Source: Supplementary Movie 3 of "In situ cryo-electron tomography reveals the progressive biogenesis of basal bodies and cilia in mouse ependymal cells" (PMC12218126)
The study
The authors culture brain cells from newborn wild-type mice, remove serum so that they differentiate into multiciliated ependymal cells, and use cryo-electron tomography to study the structure of basal bodies and cilia at different stages. Light microscopy of living cells complements the structural work.

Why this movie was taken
It belongs to a set of live recordings of cilia of different lengths and culture ages. This one is the day-3 (three days after serum removal) "medium" group; the paper defines medium as about 5.4–9.9 µm long. No knockdown or drug treatment is described for it. Single greyscale panel: SiR-tubulin, a live dye for microtubules, so bright signal is microtubules, including those in the cilia. Spinning-disk confocal, 60x objective, 37 °C, images 60 ms apart, 50 frames in the file; no clock is printed. Scale bar 5 µm.

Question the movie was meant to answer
Do day-3 cilia of medium length move, and if so, in what manner, how fast, and how do the directions of different cilia compare?

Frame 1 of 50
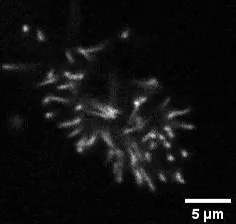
This is probably the apical surface of one differentiating mouse ependymal cell, carrying dozens of young motile cilia. Each cilium grows from a basal body docked at the membrane, and its core, the axoneme, is a cylinder of microtubule doublets; SiR-tubulin binds these microtubules, so the shafts are visible without genetic tagging. In mature ependyma, dynein arms use ATP to slide neighbouring doublets, and the axoneme's linkages turn sliding into bending. Basal bodies with aligned feet point the strokes in a common direction, so that the tuft drives cerebrospinal fluid. Three days after serum removal, assembly and alignment are probably incomplete, and the recording asks whether medium-length cilia already beat, and whether they agree on direction.

The cell already bears a well-populated tuft about 15–20 µm across. Its cilia show as rods of roughly 2–4 µm and as compact spots. The spots are probably shafts crossing the thin optical section steeply; the rods could be shafts lying in the section or shafts swept sideways during exposure, so neither gives true length. The rods do not share one orientation: many on one flank lie nearly parallel, while others splay outward around the tuft, which suggests weak alignment, though differing beat phases could look similar. A few profiles are curved or smeared, hinting at bending or movement during exposure, but one frame cannot establish beating.

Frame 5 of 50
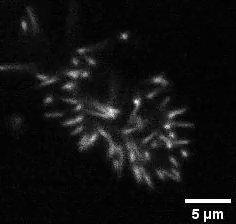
Most of the tuft's cilia are already beating, on similar rhythms. The cell switches between two arrangements every 60 ms: on one flank, shafts reach outward, draw in to compact profiles, then reach out again, while other shafts extend and retract on the opposite flank. The current frame resembles the first because roughly two cycles have passed in 240 ms. That fits about 8 Hz, presumably from ATP-driven dynein sliding. Two samples per cycle leave faster, aliased beating possible, and mature mouse ependyma in brain slices at 37 °C averages about 34 Hz (PMC9178357). Small differences at each return suggest a period slightly off 120 ms, or some variation between beats.

An isolated cilium beyond the tuft lands as a compact spot at either of two places about 3.5 µm apart, as a shaft crossing the section steeply would at the two ends of a stroke. Rods may be shafts leaning into the section, or such spots swept along during exposure. Coupling through fluid or the cell cortex could give the similar timing, but five images cannot separate a shared period from several nearby ones. Power-stroke direction cannot be read at this sampling. One central bundle barely changes; it may be immotile cilia or cytoplasmic microtubules.

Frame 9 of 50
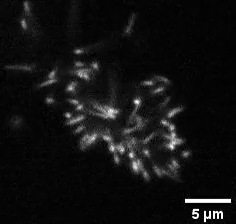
The tuft keeps beating, but successive returns are not identical, so the beat is slowly slipping against the 60 ms sampling. Over two more apparent cycles, the outward-reaching shafts on the flank nearest the scale bar shorten at each return and are compact by now. The isolated cilium beyond the tuft, at first alternating between two separate spots, now shows as a rod in nearly the same place in two consecutive images. The rod fills most of the gap between the two spots and is dimmer along its length, yet similar in total signal, so it is probably the shaft's cross-section swept through mid-stroke during exposure. The outgoing and returning sweeps overlap, which suggests a narrow back-and-forth stroke rather than a wide circle. Because slippage can run either way, it gives no stroke direction.

The central bundle and a neighbouring spot with a tail stay fixed throughout, so drift or refocusing of the whole cell cannot explain the motion. Neighbouring shafts still swing along different axes, suggesting that similar rhythms have not brought a common direction.

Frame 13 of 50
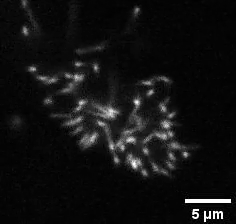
The cilia keep beating through two more apparent cycles, but the flanks no longer keep their original places in the alternation. The lower-edge shafts, which at the start reached outward in the same images as the lower-left ones, now reach outward in the opposite images, while the lower-left flank keeps its alternation. One cilium at the outer left likewise reaches outward in two consecutive images, then draws in to a compact spot. Cilia therefore differ in phase, and perhaps slightly in frequency, as expected if each axoneme is its own oscillator, only partly coupled to the others.

The isolated cilium above the tuft again lands at two spots nearly 3 µm apart, so slippage explains its earlier rod better than falling amplitude. Arched profiles along the lower flank suggest shafts bending along their length, not merely pivoting at the basal body, although overlapping cilia or a curved sweep could mimic some arches. The central bundle and tailed spot stay put while a neighbour sweeps beside them, and swing axes still diverge.

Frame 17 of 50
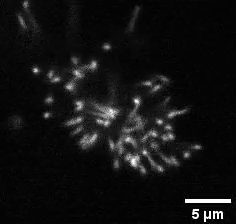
The cilia go on beating without pause, and the differences in timing between them become clearer. On the flank facing the lower edge, one cluster returns to almost the same profile every second image, so its beat stays close to a 120 ms sampled rhythm, while a cilium on the opposite flank has slipped: compact at the earlier returns, it now lies extended in two consecutive images. The upper group has likewise changed from rods to compact spots at its returns.

The isolated cilium is again a rod spanning nearly 3 µm, between eight and nine images after its first such slip. If both rods mark mid-stroke, it beats near 7.4 or 9.3 Hz rather than the 8.3 Hz of an exact 120 ms rhythm, barring faster aliasing. Such spread probably reflects individual axonemes only loosely coupled by fluid.

The earlier arch on the lower flank has broken into separate spots and straight rods, so overlapping cilia may explain it and the evidence for bending there is weaker. The central bundle remains still.

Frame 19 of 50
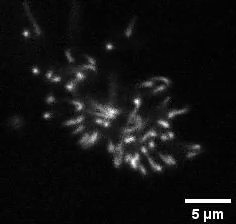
The tuft completes another apparent cycle: cilia on the lower-left flank reach outward, draw in to a row of compact profiles, then return, while the upper-left group does the opposite, from spots to extended rods and back. These opposite phases one image apart suit local rather than cell-wide timing.

The outlying cilia do not all follow. The pair furthest from the tuft, at the upper left, does not regain its arrangement after two images, and another beyond the upper edge looks nearly the same in the last two. They may beat at another frequency, with weaker fluid coupling, or belong to a neighbouring cell.

Bending now has better support: an isolated hooked profile appears on the left flank, and the arch on the upper right becomes clearer. Dynein-driven curvature would explain both, although movement during exposure or overlap could contribute. The central bundle and tailed spot stay fixed.

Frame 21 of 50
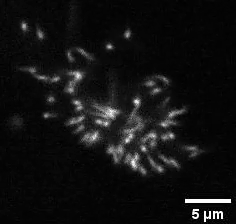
The tuft's denser lower part keeps the closest common rhythm, while cilia toward its upper left run on their own timing. Along the lower and right flanks, cilia swing away and regain nearly the same arrangement two images later, with small changes such as a compact profile on the right lengthening into a rod. On the upper-left flank, a cilium that was a compact spot now lies extended, and the farthest pair looks much alike in two consecutive images. Crowded cilia probably share more fluid coupling, but small differences in intrinsic frequency, or membership of a neighbouring cell, could also explain the split.

The curved profile on the upper right changes shape and then returns, so it follows the beat and supports axonemal bending. The left-flank hook, however, has resolved into two spots, so it may have been two overlapping cilia and is weaker evidence than I suggested. The central bundle and tailed spot remain fixed, and stroke direction still cannot be read.

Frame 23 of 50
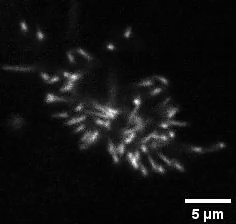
The tuft completes another apparent cycle, with lower-flank cilia reaching outward as right-flank cilia draw into compact profiles, then both largely regaining their starting arrangement. Timing still differs at the edges: the outermost cilium on the left lies extended in two consecutive images, and the outermost on the right changes only slightly at first, then stretches over about 4.5 µm. Its bright ends joined by a faint bridge may be one shaft leaving and re-entering the thin section, or a shaft swept between its two turning points, so the profile does not measure ciliary length.

The farthest pair at the upper left now swings in unison, from spots to parallel rods and back, so these neighbours share phase and axis here. Above the tuft, two spots become two rods pointing different ways and then return. The rod toward the upper right lies on the path the isolated cilium has followed from the start, while the other runs leftward from its own spot, so these are most likely two cilia on different axes, though a faint link leaves one arched shaft possible. The central bundle and tailed spot stay fixed.

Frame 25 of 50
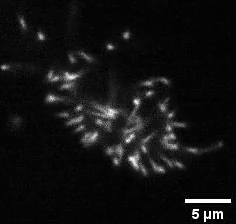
The tuft makes another apparent beat cycle, and its farthest-right cilium gives the clearest curved profile yet. It draws into a short wedge, then reaches out again as a continuous, gently curved profile about 4 µm long. This supports reading its earlier two bright ends as one cilium, but the curve could be either an axoneme bent by dynein-driven sliding or the path swept by its outer part during exposure. The arch on the upper right also straightens and re-forms, so whatever produces that curve recurs with the beat.

Coordination is still only partial. The lower flank reaches outward and largely regains its compact arrangement, but right-flank cilia return to a different pattern. At the far upper left, one of the pair lies as a rod while the other is compact, then they exchange states. I was wrong to infer a stable shared phase: these neighbours keep similar axes but their timing diverges, as loosely coupled oscillators would. The central bundle and tailed spot remain still.

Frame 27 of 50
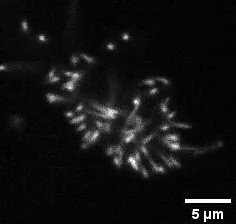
The tuft completes another apparent cycle, and this time nearly all its moving cilia regain their arrangement, including the outlying ones. The lower-edge cilia reach outward and draw back, the upper-right arch straightens and re-forms, and the right flank returns more faithfully than last time. On the lower-left flank, by contrast, the shafts now change little from one image to the next, so that group may be slipping toward mid-stroke together. The close repeat elsewhere need not mean tighter coupling: near a stroke's turning points shafts probably move slowly, so the same phase slip would alter their profiles less. One left-flank rod still returns as a spot, so individual timing differences persist.

The farthest-right cilium shortens, then places its tip almost where it was, suggesting a reproducible stroke. Its profile now runs dimly into the right-flank cluster, about 5 µm in all, but this measures a cilium only if it is rooted there and not swept. Above the tuft, the distant spot gives way to one farther out with a faint tail, while the nearer spot gives way to a dim streak pointing left; both then return. Two cilia beating together along different axes explain this best. The central bundle and tailed spot stay fixed.

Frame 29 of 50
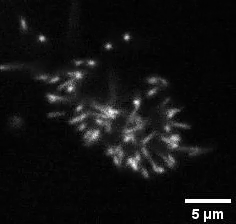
The tuft completes another apparent cycle, and the flanks now differ sharply. The lower-edge cilia reach outward and draw back into nearly the same compact profiles, but the lower-left shafts look almost alike in all three images. They have probably slipped as a group to mid-stroke, where outgoing and returning sweeps overlap, rather than stopped together, although three images cannot exclude a pause. Several upper-left cilia return changed: a hooked cluster becomes an extended rod, and another rod appears just below it. After the last, nearly complete return, this renewed mismatch fits small timing differences accumulating between loosely coupled axonemes.

The farthest-right cilium passes through a wavy profile, then reappears fainter and over 1 µm short of its previous reach, so my inference of a reproducible stroke was premature; phase slip or a tip leaving the section could explain this. The wave hints at opposite bends along one shaft, though a crossing neighbour could mimic it. The upper-right arch opens and re-forms more tightly, further supporting recurrent bending. The tailed spot and most of the central bundle stay fixed, and stroke direction remains unresolved.

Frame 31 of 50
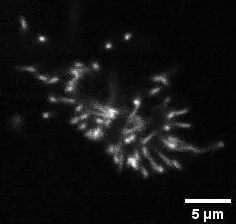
The tuft completes another apparent cycle, and the farthest-right cilium gives the longest unbroken profile so far. After shrinking to a short, dim segment, it reaches out almost continuously for about 6 µm from the right-flank cluster to its tip. If that is one shaft rooted in the cluster, it falls in the medium class; a shaft swept during exposure, or two overlapping ones, could also give it. It curves one way near mid-length and the other way toward the tip, as dynein sliding in different axoneme regions could produce, with the same reservations.

Several right-flank neighbours also return longer than before, with a wedge and a compact cluster now drawn out as rods. This common change suggests that their timing slips together, perhaps through local fluid coupling, while the lower edge repeats closely and the lower-left group still changes little between images. The outermost left cilium instead returns shorter, as a rod under 2 µm, and a left-flank rod below it returns as a spot.

The upper-right arch straightens and re-forms again, and the far upper-left pair now repeats its states. The central bundle and tailed spot stay fixed.

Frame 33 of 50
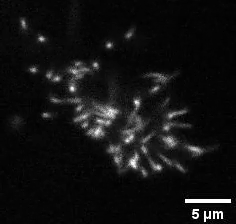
The tuft completes another apparent cycle, and the lower-left group emerges from its slip with its alternation reversed: shafts there now reach outward together in the images where they used to draw in. Their moving through mid-stroke and reversing as a group favours shared timing on that flank, by coupling or by similar intrinsic frequencies. The lower edge reaches outward and nearly regains its arrangement, while several upper-left cilia all return with shorter profiles. The leftmost shaft and two neighbours, drawn out as rods one cycle ago, now appear as spots. As on the right flank earlier, neighbours seem to slip in timing together, though they need not share one frequency.

The farthest-right cilium no longer joins the right-flank cluster: after shrinking to a dim segment, it returns as a bright wedge with a faint tail, about 3.5 µm in all. My 6 µm length is therefore less secure; the shaft may dip out of the section, or it may root separately near the wedge.

The upper-right arch does not re-form tightly but opens into a shallow double curve, which could be a reversing bend or two touching cilia. The tailed spot and most of the central bundle stay fixed while neighbours swing away.

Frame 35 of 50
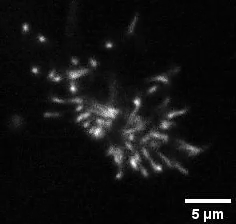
The cilia complete another apparent cycle, and neighbours on the right and left now separate in timing, so not every local group slips together, although the lower-left shafts still swing in step. On the right flank, one extended shaft returns as a compact spot, while the compact cluster just below it returns as a drawn-out, arched profile. On the left, one outer cilium lengthens from a spot to a rod while the one above it stays compact. Each axoneme there probably keeps its own frequency, with fluid coupling too weak to hold adjacent phases fixed.

Above the tuft, the nearer spot disappears and returns, whereas the more distant profile stays a thin streak in two consecutive images. That further favours two cilia, now with separate timing.

The farthest-right tip returns almost 1 µm short, so its length remains uncertain. The upper-right double curve is now a short arc and a separate faint segment, so touching cilia remain plausible. The lower flank largely repeats, and the central bundle and tailed spot stay fixed.

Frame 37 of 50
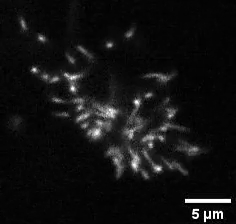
The tuft completes another apparent cycle, its lower flank largely repeating while neighbours elsewhere trade phases. On the right flank, the upper shaft returns compact while the spot just below it returns as a rod over 2 µm long, reversing their previous states. Weakly coupled axonemes with individual frequencies would do this. Yet two upper-left neighbours both lengthen from spots into near-parallel rods, so a similar phase shift can still occur locally.

Above the tuft, the nearer spot disappears and returns, while the distant profile remains through all three images, changing only in shape. This strengthens the two-cilia reading; in the middle image a long faint shaft reaches toward the nearer spot's place, probably that cilium swung aside.

The upper-right short arc and faint segment rejoin as a shallow double curve almost 4 µm long after an intervening hooked arrangement. A reversing bend along one axoneme regains plausibility, but two touching cilia remain possible. The tailed spot and most of the central bundle stay fixed.

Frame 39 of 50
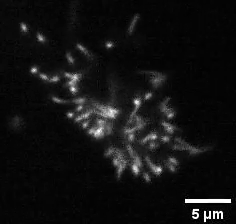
The tuft completes another apparent cycle. Its lower-left flank reaches outward and returns with little change, but the lower-edge cilia, long the steadiest, now look more alike in successive images than at any earlier point, so they are probably slipping through mid-stroke. Right-flank cilia slip in different ways. Two shafts there, both drawn out as rods one cycle ago, return compact, yet the farthest-right cilium between them fades and lengthens to about 4.5 µm. These neighbours probably share fluid but not one locked phase. On the left, one outer rod likewise becomes a spot, while the shaft just above it stays extended.

Above the tuft, the nearer spot vanishes and returns to the same place, whereas the distant profile lengthens outward through all three images, so two cilia with separate timing remain the better reading.

The upper-right double curve passes through a hook and returns as a dim fan with a thin streak. A fast sweep during exposure could produce this, as could two separating cilia, so it no longer specifically favours a reversing bend. The tailed spot and most of the central bundle stay fixed.

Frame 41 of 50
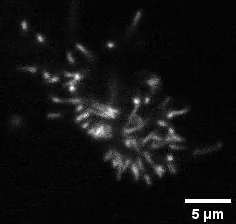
The tuft completes another apparent cycle, with the left flank's lower shafts swinging outward and returning compact, while cilia at both edges lose step. Two outer left cilia that started as spots reach outward and remain extended in the next image; one upper-right-flank shaft does the same. Single axonemes slipping past the sampling would look like this. A slower return stroke is possible too, but three images cannot separate them.

Above the tuft, the nearer spot vanishes as the distant rod becomes a single spot, then both return, the rod slightly farther out. This matching timing makes their separate rhythm less certain, though a faint streak reaching left from the nearer spot's place still favours two cilia.

The upper-right fan barely changes, then collapses into a compact haze. The farthest-right tip reaches almost 1 µm farther, but its dim shaft is now detached from the cluster, so length stays uncertain. The central bundle, tailed spot and the triangular outline below its tail stay fixed; the outline is probably non-ciliary microtubules or immotile cilia.

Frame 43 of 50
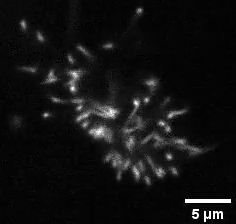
The cilia beat through another apparent cycle, and the outlying shafts show best how poorly their directions agree. The far upper-left pair swings away toward the upper left and returns, while the distant cilium above the tuft draws into a spot nearer the tuft, then reaches toward the upper right, its faint tail leading back toward that spot's place. The nearer profile becomes a streak pointing left and returns as a short rod, again fitting two cilia on separate axes. Such splay probably reflects basal bodies not yet aligned, though power strokes remain unreadable.

Timing still slips cilium by cilium: two left-flank spots barely change, then become a pair of diverging rods, while the lower flank largely repeats. The farthest-right cilium brightens and rejoins the right-flank cluster, a profile of about 5 µm if it is one shaft.

The central bundle, the tailed spot and the triangular outline below it hold their shape and place as neighbouring shafts sweep past.

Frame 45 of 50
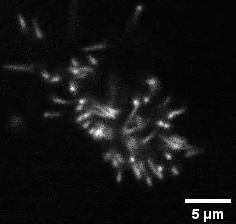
The cilia beat through another apparent cycle, and the two above the tuft keep different timing. The distant cilium draws into a spot and returns toward the upper right, its now bright tail tracing the same straight path of about 3.5 µm between its two turning points. Meanwhile, the nearer profile lengthens leftward through all three images, as it would when slipping through mid-stroke. Two cilia with separate timing and axes explain this best, as expected of weakly coupled axonemes. The outermost left cilium likewise lengthens outward without alternating, probably because its phase has slipped, while the lower flank swings outward and returns almost unchanged.

On the right flank, one arm of a sharp chevron stays put while the other disappears, favouring two overlapping shafts over one bent axoneme. The farthest-right tip returns over 1 µm short and dim, as its neighbours gather into a fan.

The tailed spot, triangular outline and bright end of the central bundle persist while moving shafts pass around them.

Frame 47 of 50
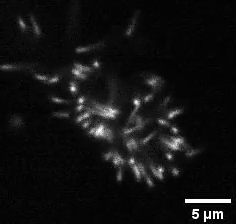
The cilia beat through another apparent cycle, and the two above the tuft again appear side by side in every image. Both draw into separate compact spots at their inner ends, then reach out again, one leftward and one toward the upper right. This makes a single arched shaft very unlikely. Their timing matches here although it differed one cycle ago, while their axes stay far apart, so matching rhythm does not bring matching direction. Basal bodies still facing different ways would explain the splay.

The outermost left cilium, which I described as lengthening without alternating, now collapses to a spot and extends over 4 µm. It has therefore kept beating, and phase slip explains its earlier behaviour. The farthest-right shaft reaches about 1 µm farther in a gentle curve, then returns to its previous reach.

The lower flank largely repeats, and the far upper-left pair shortens and returns together. The tailed spot and the bright end of the central bundle stay fixed.

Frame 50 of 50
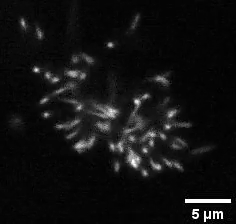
The cilia beat on to the end of the recording, making about one and a half apparent cycles, so the cell now sits at the opposite stroke position. The lower-left shafts reach outward as the outermost left cilium and many lower-edge cilia draw in; they exchange states twice more and finish near the arrangement of two images earlier.

Above the tuft, the nearer cilium alternates between leftward rod and spot, whereas the distant one stays extended for two images before shrinking to a spot and re-extending. Their matched timing was therefore brief, as expected of weakly coupled axonemes. The farthest-right tip reaches about 1.7 µm outward, draws back and reaches out again, but its dim shaft remains detached, so its length stays unproven.

Over roughly 3 s, the tuft sustains beating near an apparent 8 Hz, faster aliased rates aside, along divergent axes. The best isolated cilia have kept to narrow, nearly straight paths of about 3.5 µm, which favours back-and-forth strokes over wide rotation. Incomplete basal-body alignment probably contributes to the splay, though power-stroke directions remain unreadable. The tailed spot and the bright end of the central bundle never join in.

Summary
This is probably one differentiating mouse ependymal cell, whose apical tuft of cilia is already motile three days after serum removal. In motile cilia generally, dynein slides axonemal microtubule doublets, and structural linkages turn that sliding into bending. SiR-tubulin shows shafts crossing a thin section: isolated cilia appear as a spot at either end of the stroke and as a rod along the path between, probably swept during exposure. By 0.24 s (frame 5), most had completed about two apparent cycles near 120 ms each, and beating continued without pause until about 2.94 s (frame 50). Flanks slipped against the sampling at different times. The lower edge reversed its alternation around 0.3–0.4 s (frames 6–8) and again near 2.2 s (frame 38). The lower-left shafts, the steadiest group, kept theirs until they passed mid-stroke together at about 1.6–1.7 s (frames 27–29) and re-emerged reversed by 1.9 s (frame 32). Right and upper-left cilia slipped more often, and neighbours there matched only briefly, as weakly coupled oscillators would. A central bundle and a tailed spot never joined in.

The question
The movie answers it partly. It shows clearly that day-3 cilia in this group move (frames 1–5, sustained to frame 50), unlike those in the paper's day-3 short-cilia recording, which barely change. The clearest isolated cilia swing back and forth along straight paths of about 3.5 µm, straying only about 0.1 µm sideways. That favours a planar stroke over wide rotation, although one focal plane cannot show the whole stroke. Curved profiles (frames 25 and 31) may be bending, but overlap or a curved sweep could mimic them. The apparent rate is about 8 Hz: near 8.3 Hz along the lower edge, 8.0 or 8.7 Hz on the lower left, and about 7.4 or 9.3 Hz on the right and upper left. Sampling at 16.7 images per second cannot choose within each pair or exclude faster aliases near 25 Hz; mature mouse ependyma in slices at 37 °C averages about 34 Hz (PMC9178357). Swing axes clearly diverge, even between cilia briefly in step (frames 45–47), but power-stroke directions are unreadable. Because rods can be swept paths, profiles of 4–6 µm measure reach rather than ciliary length, so the medium length is not confirmed here.

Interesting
Swing axes are not random: they tend to radiate from the tuft's centre, and neighbours often lie parallel (frames 1 and 50). A domed apical membrane could cause this, so my basal-body misalignment explanation is not required. I am fairly confident of the pattern, much less of its cause. Z-stacks with a membrane dye and basal-foot staining would separate these.

The tailed spot, the triangular outline below it and the bright end of the central bundle stay still amid beating cilia. They could be immotile cilia or cytoplasmic microtubules. I am confident they do not move visibly, unsure of their identity. Locating the cell afterwards and staining ARL13B, axonemal dynein and basal bodies would distinguish them.

The lower-left shafts reverse their alternation as a group, while right and upper-left neighbours part company. Crowding may strengthen fluid coupling there, or those axonemes may simply have similar frequencies. I am confident of the group slip, not of its cause, since edge cilia may belong to neighbouring cells. Imaging at several hundred frames per second while varying medium viscosity, with cell borders labelled, would test it.

